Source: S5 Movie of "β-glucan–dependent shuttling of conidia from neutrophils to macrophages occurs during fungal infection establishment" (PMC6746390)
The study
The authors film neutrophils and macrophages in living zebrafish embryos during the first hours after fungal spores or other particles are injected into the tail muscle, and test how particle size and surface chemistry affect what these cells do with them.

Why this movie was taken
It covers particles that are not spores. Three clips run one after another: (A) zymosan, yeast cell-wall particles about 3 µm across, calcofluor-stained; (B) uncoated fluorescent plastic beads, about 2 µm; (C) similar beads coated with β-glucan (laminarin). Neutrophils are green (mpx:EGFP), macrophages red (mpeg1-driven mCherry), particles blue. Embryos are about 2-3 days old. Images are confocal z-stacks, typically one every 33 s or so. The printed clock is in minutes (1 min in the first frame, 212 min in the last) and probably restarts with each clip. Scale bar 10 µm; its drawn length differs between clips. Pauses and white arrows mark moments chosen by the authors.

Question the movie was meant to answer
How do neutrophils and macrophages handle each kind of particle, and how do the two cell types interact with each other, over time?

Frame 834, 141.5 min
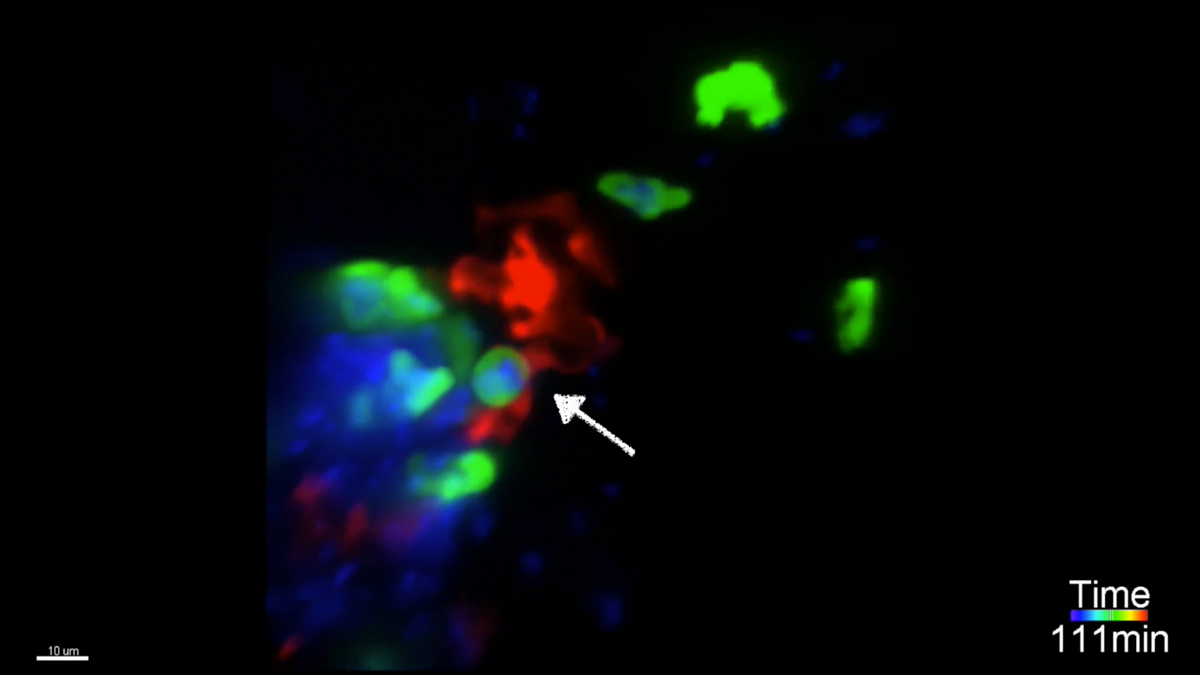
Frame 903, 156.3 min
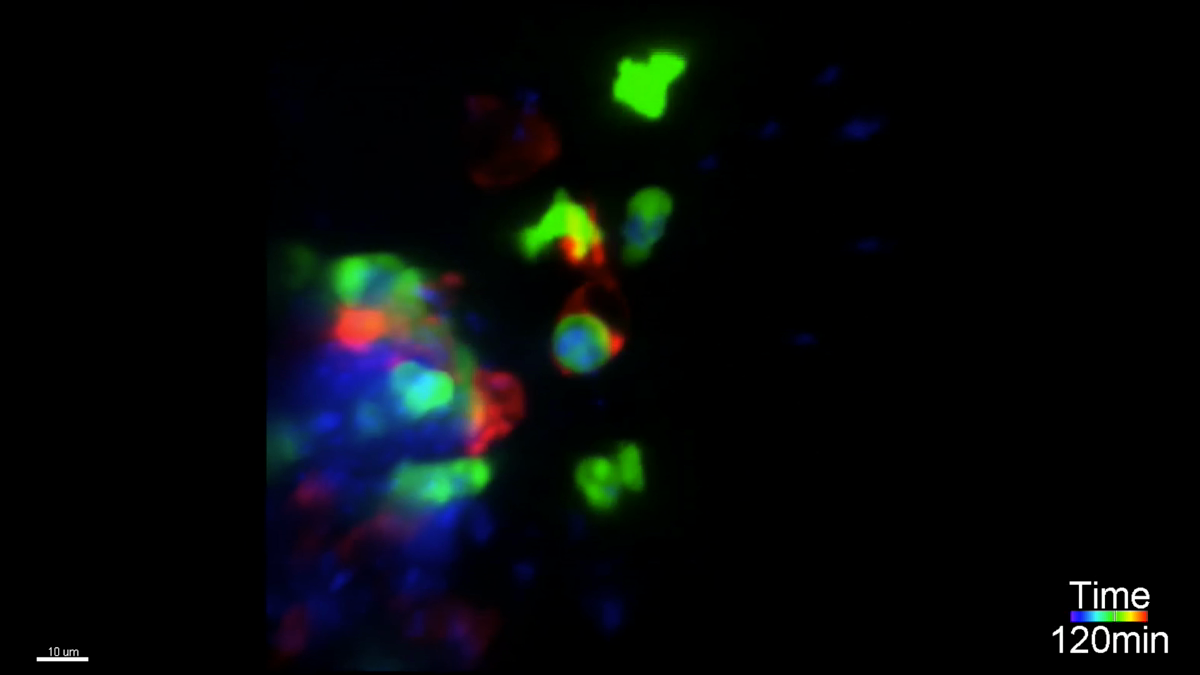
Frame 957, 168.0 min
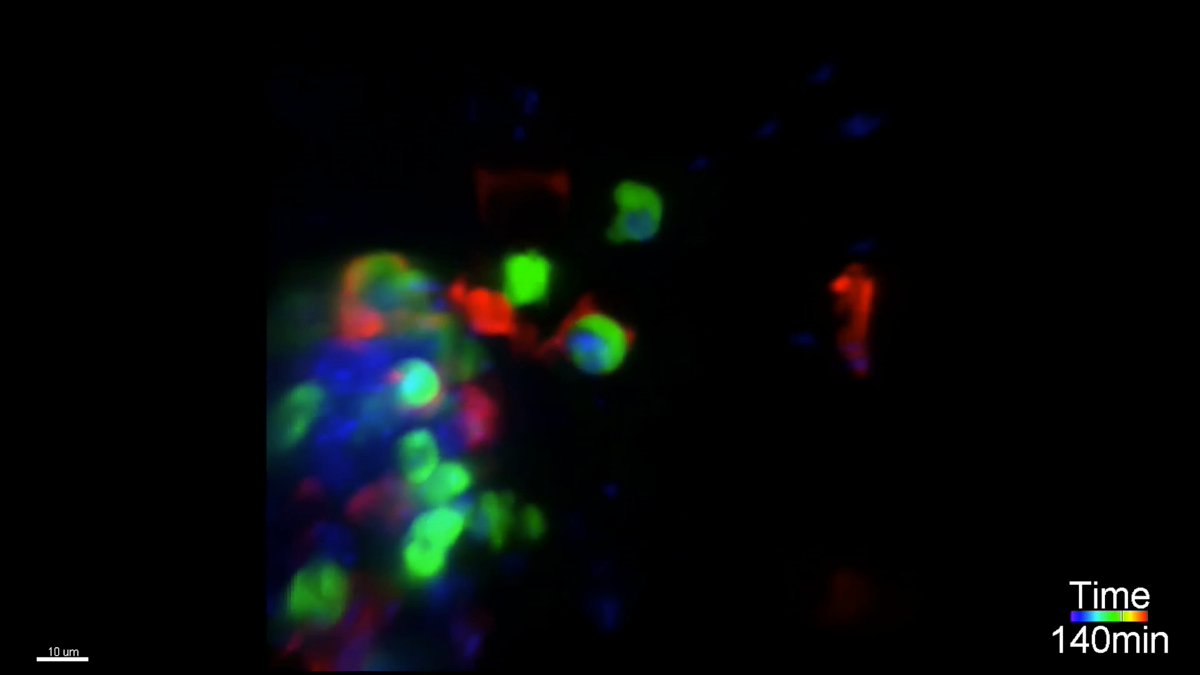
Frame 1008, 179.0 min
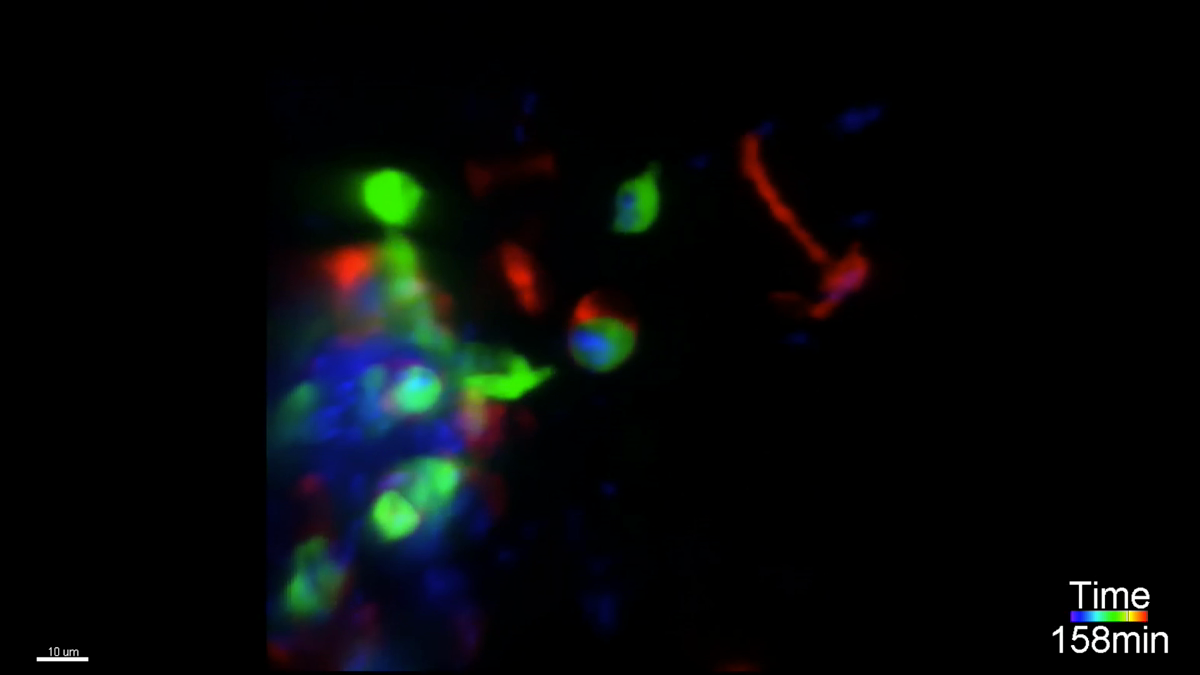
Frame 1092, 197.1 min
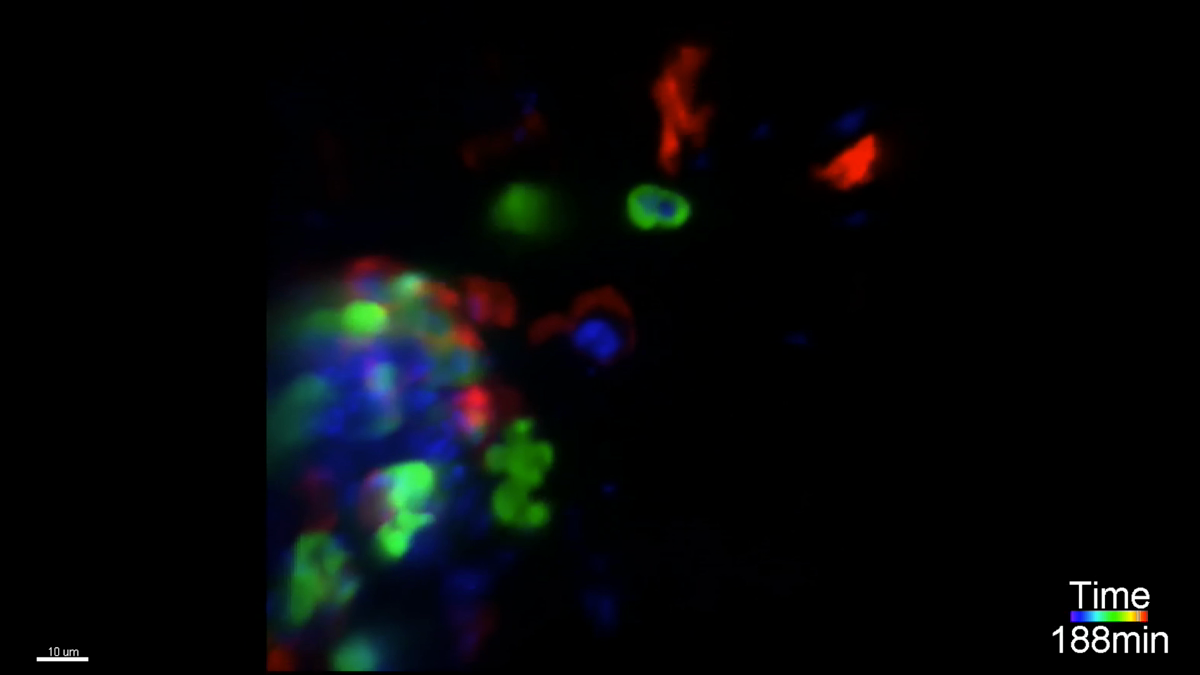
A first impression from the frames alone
Engulfed neutrophil stays bright for over 20 min, fades slowly, then loses its EGFP abruptly. EGFP is steady from enclosure (about 122 min) to about 145 min, halves by about 170 min, then falls by some 60% in about a minute while bead signal holds. Known: EGFP is quenched by acid. Inference: the cytosol stays protected by an intact plasma membrane, perhaps of a still-living cell, until it ruptures. That would make live-cell engulfment (phagoptosis or entosis-like killing) as possible as clearance of an already dead cell.

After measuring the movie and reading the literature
Swallowed neutrophils stay bright, then lose their green
In one zebrafish clip, two of two neutrophils that could be followed inside macrophages kept their green label for roughly 45-50 minutes and then lost most of it, one within about a minute and the other over about five, while their beads stayed visible.

What is missing comes first: nothing in these data reports membrane integrity, vacuole pH or neutrophil viability, so the cause of the green loss is untested. What is seen rests on two cells in one clip.

In the uncoated-bead clip a macrophage closes its red wall round a rounded, bead-stuffed neutrophil at about 119-122 min. The green does not vanish on entry. It rises slightly to about 143 min, falls by roughly 40% between about 150 and 161 min, then declines slowly. Between 170 and 171 min it collapses from 89 to 35 grey levels, about 74% of the signal above floor, where preceding steps averaged 3%. Beads keep their signal and position, and one free bead-laden neutrophil does not dim, so bleaching, focus or a cut cannot explain it. The collapse is not wholly without warning: the two preceding steps were already faster, and the bead cluster had begun to shift.

A second neutrophil in the bead mass gains a red ring between about 132 and 147 min, then falls from 200 to 55 at 176-181 min while its bead persists. Delayed loss is therefore 2 of 2; the one-minute step is 1 of 2. In the second cell red fell with green, the display was near saturation earlier, and there are no z-views, so it is weaker evidence. Three other movies showed no whole-cell engulfment in contact sheets.

The best reading is that the swallowed cell's membrane shields its cytosol until it gives way and EGFP is quenched and degraded. Late or abrupt acidification without rupture explains the slower second cell and the earlier partial loss almost as well. Live capture is possible but unsupported: by eye the first neutrophil was round and nearly static for over 20 min before contact.

The paper reports the extinction, calls it rapid following engulfment, and proposes acidification. S3 Fig repeats one time stamp in four panels, hiding the interval. The movie adds that, in case 1, loss came about 50 min after enclosure. Worm polar bodies already show delayed corpse-membrane breakdown in phagolysosomes, entotic vacuoles a sharp late pH drop, and efferocytic phagosomes eGFP quenching. What is left as new is modest: timing for two zebrafish neutrophils in vivo, and the caution that, in these two cells, green loss did not mark the time of engulfment. A pH-stable label with a neutrophil membrane label and a death reporter would decide the cause.

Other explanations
(1) Late or abrupt vacuole acidification (lysosome fusion) without membrane rupture: eGFP pKa about 6 makes a pH crossing look steep. For: partial loss at 150-161 min, acceleration before collapse, slower case 2. Against: 74% net in about 1 min in case 1. About 35%.
(2) Live engulfment, loss marking the neutrophil's death (phagoptosis, entosis-like). For: entotic vacuoles keep stable pH around live cells and drop sharply with inner death (abstract). Against: round and static before contact, by eye; no viability marker. About 20%, overlapping the others.
(3) EGFP leak into the macrophage or out of a torn vacuole. Against: no visible green gain in the rim, outline kept in case 1 (not quantified). In case 2 red falls too, so not excluded there. About 7%.
(4) Bleaching, focus, splice, display: control, beads and position unchanged in case 1. <3% for case 1.
(5) Case 2 only: lysis of an incompletely enclosed neutrophil, or both cells leaving the focal or projected volume; red falls with green while the bead stays, crowded mass, no z-views. About 25% for that case.

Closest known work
PMC6746390 (opened): same cell; EGFP extinction with beads kept, attributed to acidification. Left as new: the delay, the step in case 1, and a second cell.
PMC11581207 (opened; nearest for mechanism): C. elegans polar body keeps its plasma membrane inside the phagolysosome, then the membrane breaks and histone label disperses, 10±3 min after internalization. Differs: direct membrane and histone markers, non-apoptotic polar body, blastomere as eater. Left as new: a neutrophil in a vertebrate macrophage, with a longer delay, but without proof of membrane breakdown.
PMC7822940 (opened): entotic vacuoles have stable pH with live cells inside and drop sharply with inner-cell death; cultured epithelial cells, keima every 10 min.
PMC11024195 (opened): tandem mCherry-eGFP; eGFP quenched in efferocytic phagosomes, blocked by bafilomycin or chloroquine.
PMC7612538, PMC5617392: search entries only, not opened.

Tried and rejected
Fixed-mask mean green was contaminated by passing neutrophils; replaced by cell-based p90 and bead-free medians. Automatic tracking of case 2 drifted after signal loss; replaced by a fixed window. A third wrapped neutrophil fades at about frames 985-1009 but overlaps neighbours; not scored. Bead rearrangement as a rupture sign failed: the cluster starts to move before the collapse and its elongation falls gradually from about 1.9 to 1.4. Shape comparison (captured solidity 0.978, step 1.87 px; control 0.952, 3.92 px) is from after capture and says nothing about viability before it. Step repeat failed in case 2.

